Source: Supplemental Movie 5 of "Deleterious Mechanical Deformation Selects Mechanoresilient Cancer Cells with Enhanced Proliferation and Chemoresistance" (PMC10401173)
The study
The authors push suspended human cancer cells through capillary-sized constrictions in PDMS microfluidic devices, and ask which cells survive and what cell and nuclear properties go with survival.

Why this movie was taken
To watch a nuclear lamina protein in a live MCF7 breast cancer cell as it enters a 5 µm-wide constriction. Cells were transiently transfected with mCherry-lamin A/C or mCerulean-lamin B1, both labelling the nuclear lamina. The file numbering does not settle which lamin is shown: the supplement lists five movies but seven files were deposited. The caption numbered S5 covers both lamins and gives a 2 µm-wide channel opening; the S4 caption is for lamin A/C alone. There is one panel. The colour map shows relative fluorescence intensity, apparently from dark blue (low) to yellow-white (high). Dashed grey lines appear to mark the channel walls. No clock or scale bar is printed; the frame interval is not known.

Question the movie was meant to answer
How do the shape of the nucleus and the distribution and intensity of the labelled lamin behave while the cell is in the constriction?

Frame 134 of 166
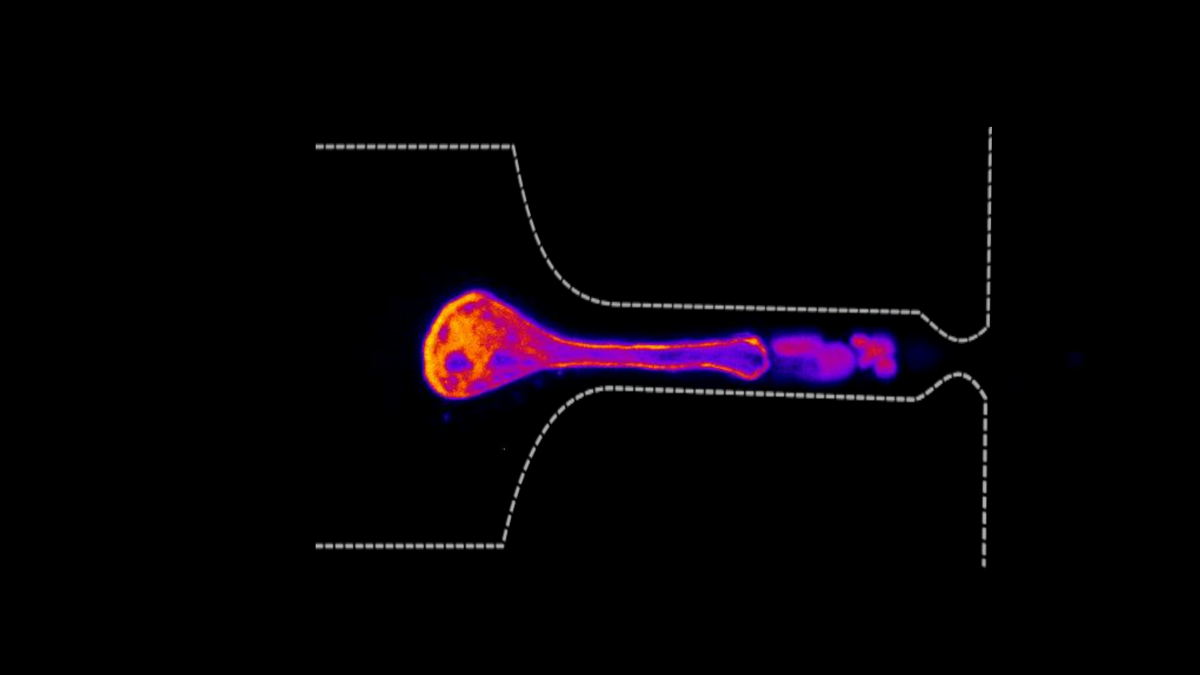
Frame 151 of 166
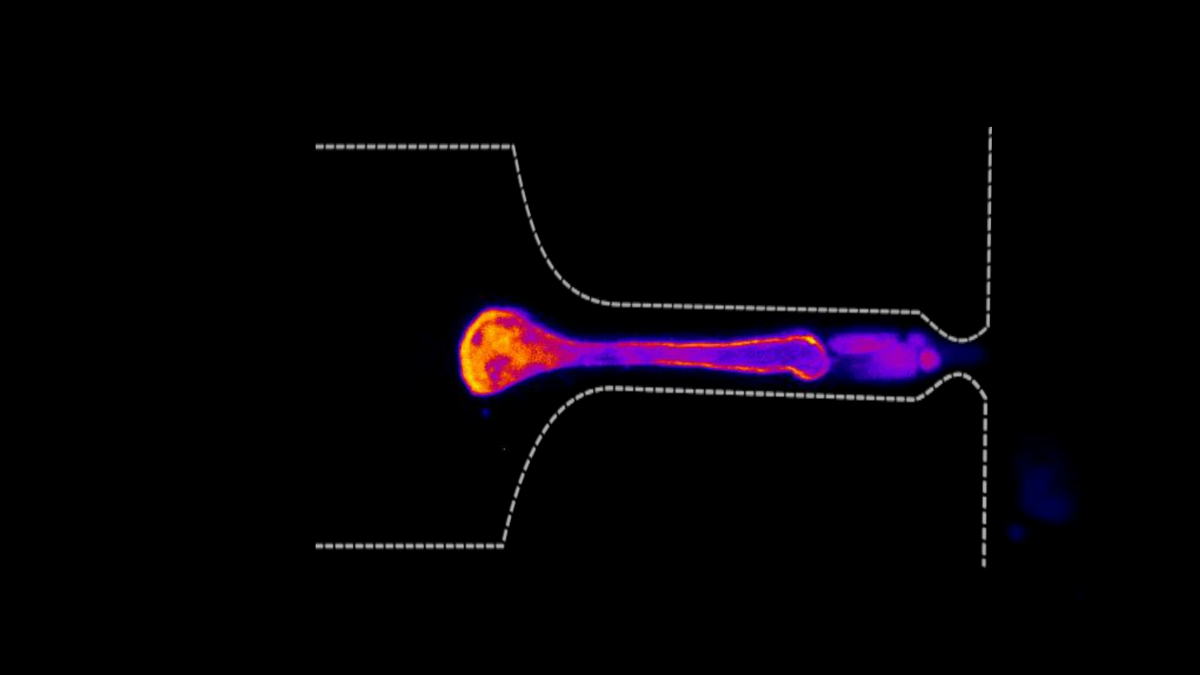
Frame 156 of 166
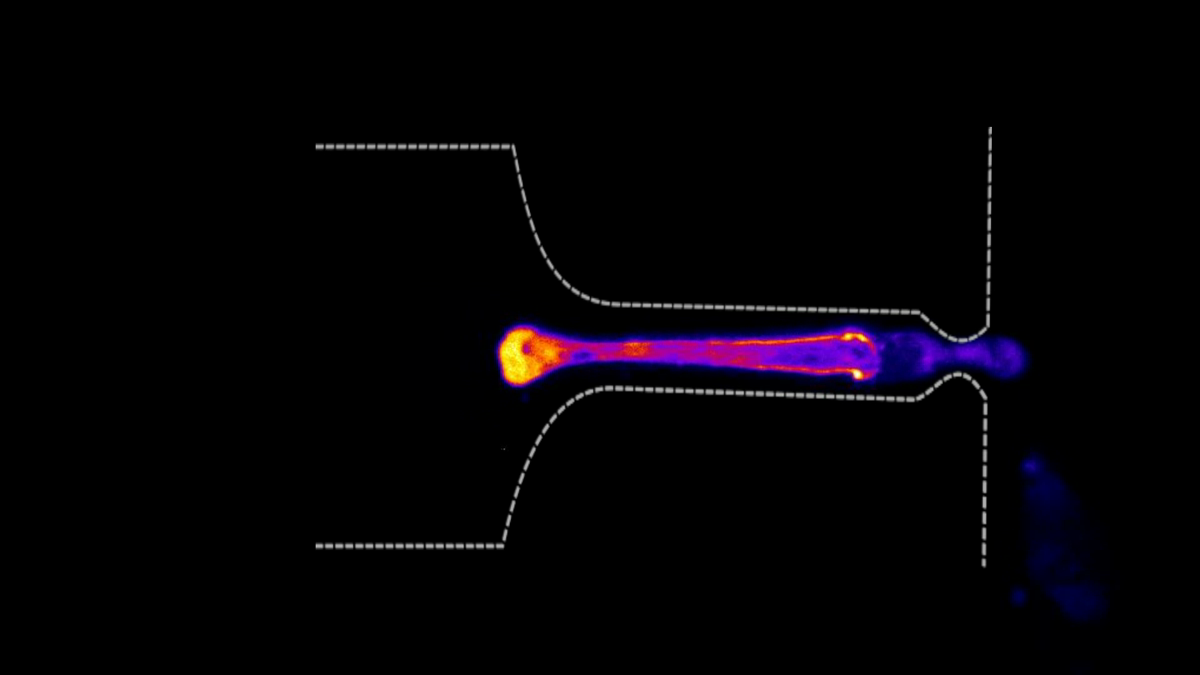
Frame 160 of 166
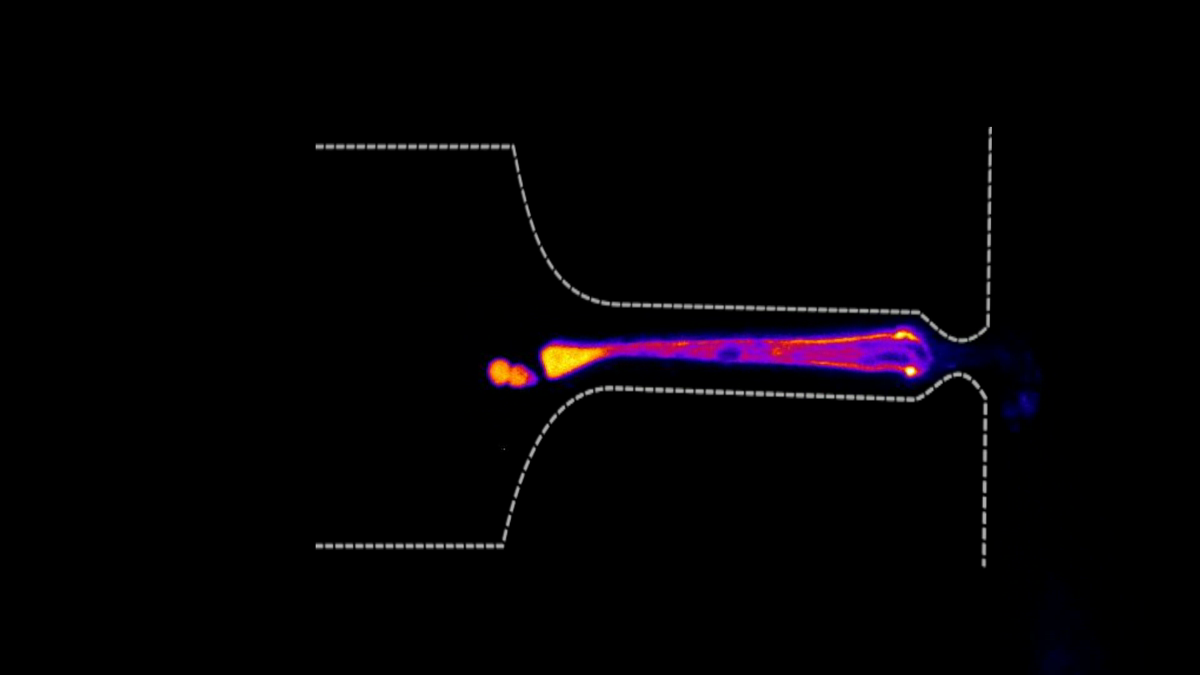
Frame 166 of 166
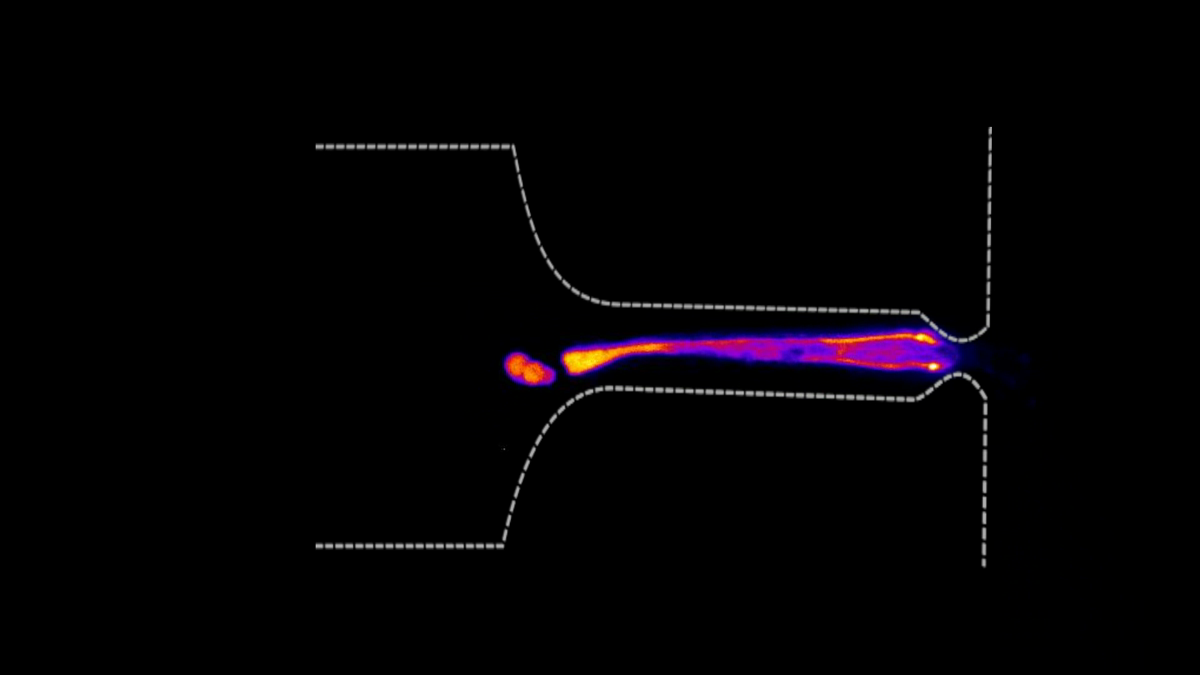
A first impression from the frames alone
A bright two-lobed lamin body appears where the nuclear rear bulb had been: possible rear pinch-off. Seen: at frame 156 the nucleus ends in a rounded bulb with a bright rear crescent and no body behind it. By frame 160 the nucleus ends in a narrow wedge, and a two-lobed body, much brighter than the bodies that ran ahead, sits almost exactly where that bulb was. It lags at first, then follows. Inference: its location, timing and near-nuclear brightness fit a piece of the nuclear rear cut off or left behind as contents rushed forward. Note 12 favoured a micronucleus entering focus; the positional match makes pinch-off at least as plausible. Its trailing edge lies slightly behind the former rear, which argues for a separate body or slight recoil.

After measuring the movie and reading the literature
Squeezed nucleus sheds lamin A/C at its rear
In each of the two lamin A/C-labelled cells filmed, lamin A/C material appears behind a nucleus forced through a narrow channel; in the cell asked about it appears within two frames, and the paper's own supplementary figure already arrows it as lamin A/C separating from the nuclear shell.

What could not be tested comes first. There is no DNA movie and no z-stack, so whether the rear body carries DNA, or moved in from another plane, is open. Lamin B1 was not filmed in this cell.

The nuclear lamina is a shell of A-type and B-type lamins. The first reader saw a bright two-lobed body behind a squeezed nucleus and suspected that the rear had been pinched off.

The body is real (1 event, 1 cell). Frame by frame, the rear bulb shrinks through 156-157, a dim bud touches its lower corner at 158, and a separate bright body is there at 159, two-lobed by 160. Behind the rear, signal is at most 1 of 255 in frames 156-158 and 188 at 159. No splice is seen.

Pinch-off is only partly supported. The bud fits release from the rear. But the trailing edge (x 488-490) lies behind the earlier rear (512-518), and the nucleus does not clearly lose the 105k that the body gains. That last result also counts against my own reading and for entry into focus.

The second cell is the useful test. Its red and green movies register well (0.88). In 62 of 62 frames, lamin A/C sits behind the nucleus at 0.33-0.65 of nuclear level, and lamin B1 at 0.00-0.06 (checks by eye). Rear lamin A/C bodies are therefore in 2 of 2 labelled cells, and B1-free in the 1 of 1 where B1 was filmed. Against a close match, the second cell's bodies are dimmer and build up gradually, so the abrupt release is 1 of 2.

The source paper already shows this. Fig. S4e at T=192 s has a white arrow by the same body, with the legend that lamin A/C gets segregated from the lamina; the merge with Hoechst shows it red with no obvious blue, in a small, dim panel. Fig. S4f shows red rear material at T=78 s, unarrowed. The text says that lamin A/C segregates while lamin B1 stays intact.

I judge shedding of lamin A/C-rich material at 70%, an existing body entering focus at 18%, and a DNA-bearing piece at 10%. Extrusion, pressure and absence of DNA are inferences.

Outside the source, the nearest paper opened reports that lamin A flows at high strain rate in aspirated nuclei, but with lamin B diluting more readily. What remains new is small: the bud and the two-frame release, in one cell. A DNA movie with z-stacks would decide.

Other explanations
1. Body already present (earlier drop or micronucleus) coming into the focal plane: 18%. For: near-full brightness in one frame; 105k gain not matched by nuclear loss; a 93-100 refocus-like jump shows focus matters in this movie. Against: at most 4 of 255 behind the rear at f152-158, then a bud in contact. 
2. Pinch-off of a DNA-bearing nuclear piece: 10%. For: place, timing, brightness, bud. Against: body behind the earlier rear; Hoechst not evident in it, though Hoechst is dim in the rear wedge too, so this is weak. The second cell's B1-free rear bodies argue against pieces of whole envelope there, not directly here. 
3. Dim speck below the nucleus brightening, or display/splice artefact: 2% together. The speck is still separate at f157; the body lasts 8 frames, moves, and is in the printed figure.

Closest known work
Nearest: PMC10401173, the source (text passages and Fig. S4 opened): same event, same cell, arrowed as lamin A/C segregation. Left as new: only the bud at f158 and the two-frame release at the rear. 
Nearest outside: PMC8928808 (opened, passages): aspirated nuclei; lamin B dilutes at the tip at once, lamin A flows above a critical rate. Same: lamin A flows under fast strain. Differs: leading-tip dilution, no detached rear drop in the passages read; and there lamin B dilutes more readily, the opposite ranking to the source. 
PMC9617480 (opened, passages): lamin C gathers at laser rupture sites, B1-free. Differs: laser, no detached drop in passages read. 
PMC3206950 (opened, passages): lamin B1-negative buds with DNA become micronuclei. Differs: serum blebbing, DNA-rich. 
PMC11883270, PMC12669966: abstracts only. PMC4833568 not available.

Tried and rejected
Signal budget: indecisive, leaning against a simple cut-off piece; a single plane and falling signal limit it. First green-channel test: invalid, fixed thresholds broke the thin rim. Second: failed at 4 of 15 sampled frames. Both replaced by registering the two channels and using one mask, which worked in all 62 frames. That method also gives the leading material as lamin A/C 0.2-0.4 and B1 at most 0.02 in the rows printed up to frame 56; from frame 60 B1 ahead reads 0.25-0.40, as nucleus enters the front window past the 2 µm opening, so it is not used. Two zooms used a wrong crop. Frame interval about 1.2 s is inferred from T=192 s matched to about f159-160. Searches found no separate report of detached rear lamin A/C drops; they cover open papers only.

